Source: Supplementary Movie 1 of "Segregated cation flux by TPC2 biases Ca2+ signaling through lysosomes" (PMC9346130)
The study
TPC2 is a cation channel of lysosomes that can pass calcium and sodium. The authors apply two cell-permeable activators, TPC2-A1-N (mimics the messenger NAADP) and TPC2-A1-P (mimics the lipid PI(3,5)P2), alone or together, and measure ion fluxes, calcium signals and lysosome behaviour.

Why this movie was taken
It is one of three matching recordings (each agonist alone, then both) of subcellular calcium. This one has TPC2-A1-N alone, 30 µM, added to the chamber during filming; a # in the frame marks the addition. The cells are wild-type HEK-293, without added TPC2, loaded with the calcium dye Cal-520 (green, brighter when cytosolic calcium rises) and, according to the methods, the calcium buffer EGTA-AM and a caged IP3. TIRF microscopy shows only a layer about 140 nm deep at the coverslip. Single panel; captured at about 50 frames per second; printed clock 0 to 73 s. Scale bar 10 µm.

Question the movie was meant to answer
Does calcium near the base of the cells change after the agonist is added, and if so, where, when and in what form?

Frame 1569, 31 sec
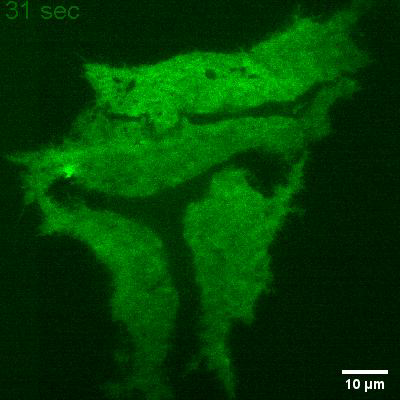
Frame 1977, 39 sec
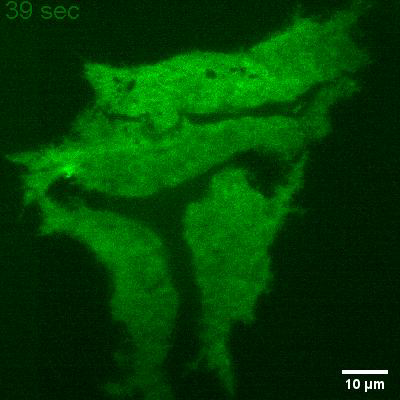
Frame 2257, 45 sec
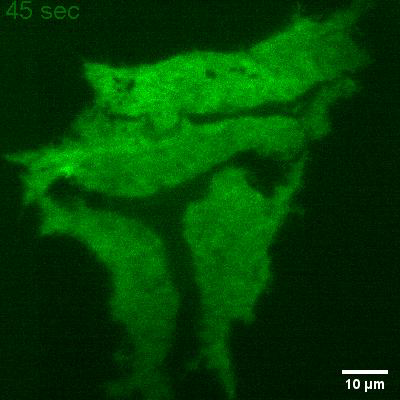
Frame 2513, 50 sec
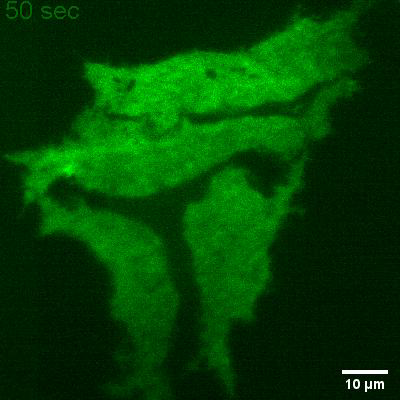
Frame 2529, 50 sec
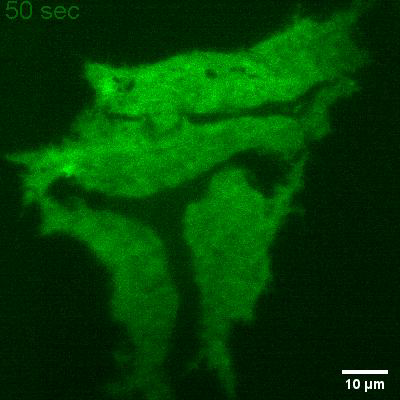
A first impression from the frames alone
One fixed point source switches on, off and on again, holds a near-flat plateau for about 19 s, then closes in a fast step with a slow tail. Seen: Cal-520 jumps to about three times rest within one sample near 31.1 s, is gone by 31.7 s, returns at the same place at about 35.2 s, stays on with only a slow sag to about 54.3 s, drops below half within a second, and fades by about 63 s. Known: HEK IP3-receptor puffs last about 30 ms at half height (PMC6127726). Inference: this is a different mode from puffs. It could be channels locked open, a group of lysosomes, ER release with refilling, or a small entry site in the plasma membrane. One lysosome could hardly supply it, so a local TPC2 leak alone is a strained explanation. A transient membrane lesion that opens and reseals would also give an abrupt start and slow end. The background predicts local calcium signals but not this switching plateau.

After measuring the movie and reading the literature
A calcium point source latches on for 20 seconds
After a lysosomal channel activator was added, one fixed spot at one cell's edge released calcium for 0.4 s, stopped, then switched back on for nearly 20 s while calcium rose slowly through that cell alone, far longer than the events of tens of milliseconds that the paper measures; the source of the calcium and the link to the drug are untested.

What is untested comes first. These files hold no vehicle, calcium-free, knockout or membrane-dye recording, and the decoded movie keeps one frame in seven. Source, channel and dependence on the drug therefore remain open.

What is seen is clear. At the base of one of about five HEK cells, beside the gap at its narrow neck, calcium jumps within one sample about 21 s after TPC2-A1-N. The pulse is square, lasts about 0.4 s and falls back to rest. After 3.5 s it returns at the same pixel, 7-18% weaker, and holds for about 19.5 s. It closes in stages; a remnant ends abruptly near 62 s, so the tail is not only passive fading. One rule applied to the whole movie finds nothing else longer than 4.3 s.

The plateau is not truly flat: its integrated local signal sags by 32%, partly because focus shifts. Calcium also rises slowly through the host cell, later with distance (half-rise 1.8 s near 5 µm, 8.3 s near 40 µm), while regions in three other cells stay within 6%. That resembles a tap filling a basin, but the farthest regions begin to rise equally early, so some release elsewhere is possible. Early plateau noise matches equally bright areas, against a train of puffs; late noise exceeds it, for fast flicker.

By estimate one lysosome holds too little calcium. The outside medium or the ER could supply it. A resealing tear is unlikely, since the source closed, reopened, and the cell kept its dye. I favour a fixed conductance, perhaps in the plasma membrane; that ranking is inference.

In movie 3 (both agonists) two more sites switch on abruptly. One lasts over 22 s; another opens and shuts in blocks for about 20 s. Other sites there flicker raggedly for as long, so forms may grade into each other. Movie 2, TPC2-A1-P alone, has none. Three step-like sites in two of three movies do not establish a drug effect.

The paper circles the movie 1 site in Fig. 4d as a tuff site, yet Fig. 4e and Supplementary Fig. 4 describe brief events, and its window of up to 30 s catches only the plateau's start. The nearest paper opened, PMC10931537, reports tuffs without IP3 receptors but no sustained mode in the passages read. Switching point sources are known from entry channels such as expressed TRPV1 (PMC4337616). New here is only their seconds-long form in these TPC2-agonist recordings.

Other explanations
1. Train of brief tuffs or puffs too fast to resolve, about 15%. For: late-plateau noise (5.6 against 4.0); ragged sustained sites in movie 3. Against: early plateau noise is as expected, though dye saturation or slight clipping could hide flicker; square first pulse. Needs the full-rate trace, not available.
2. Membrane lesion that reseals, about 7%. For: cell edge, large flux, staged closing. Against: complete closure after 0.4 s and reopening at the same pixel; host signal afterwards 1.0-1.1 of rest, no dye loss seen; edge looks unchanged. Needs an impermeant dye.
3. Sustained ER release, about 25% (inside the best form). For: large store; IP3 receptors amplify TPC2 signals (PMC10931537). Against: usual HEK puffs last about 30 ms. Needs IP3-receptor-null cells.
4. Single-lysosome TPC2 leak, under 5%, on the supply estimate only.
5. Focus, thickness or motion, under 2% for the switching; focus does explain part of the sag.
6. Display clipping as cause of the plateau, under 2%.
7. Unrelated to the agonist, about 40%, overlapping the best form. Onset is about 21 s after addition and no vehicle recording exists.

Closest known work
Nearest opened: PMC10931537, the follow-up. Same: TPC2 agonists, Cal-520 TIRF, HEK cells; tuffs persist in IP3-receptor-null cells; measured in the first 30 s. Differs: no seconds-long plateau in the passages read (not read whole; videos and figures not seen).
PMC6127726 (opened): HEK puffs about 30 ms at half height, about 63 ms with IP3R2, a tail of very long events, stepwise closures. Differs: far below 19.5 s.
PMC4337616 (opened): expressed TRPV1 in HEK293T/17 gives local entry sparklets with discrete amplitudes, absent without external calcium. Same kind of switching point source; different channel and agonist.
PMC4562663 (opened): amyloid pores as stepped point sources in oocytes; transitions mostly milliseconds.
PMC13505323 (opened): TRPC3 near-membrane hotspots in neurons.
PMC6685976 (opened, a check, methods passage only): Piezo1 flickers; durations not checked.
PMC7253181 (abstract only): diffuse second IP3 release mode.
Left as new: seconds-long, step-like point sources in TPC2-agonist TIRF movies, one of them circled as a tuff site.

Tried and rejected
Frame duplication or splicing: none. Clipping as cause of the plateau: rejected. Lateral drift: 0.6 px or less. Sag as pure source run-down: partly focus, remainder open. Discrete levels in the off phase: not separable at 0.14 s. Claim that amplitudes are equal: narrowed to 7-18% lower on reopening. Claim of pure point diffusion: narrowed, because distant 25%-rise times are alike. First detector gave many edge hits, so its counts are not used. The long-run scan bridges gaps of up to about 1 s, so its movie 3 list also contains slow ramps and merged trains; raw traces were used to separate them. At the movie 3 site (102,106) a bright neighbouring process contaminates the surround and the Gaussian fits fail, so no width is claimed there.

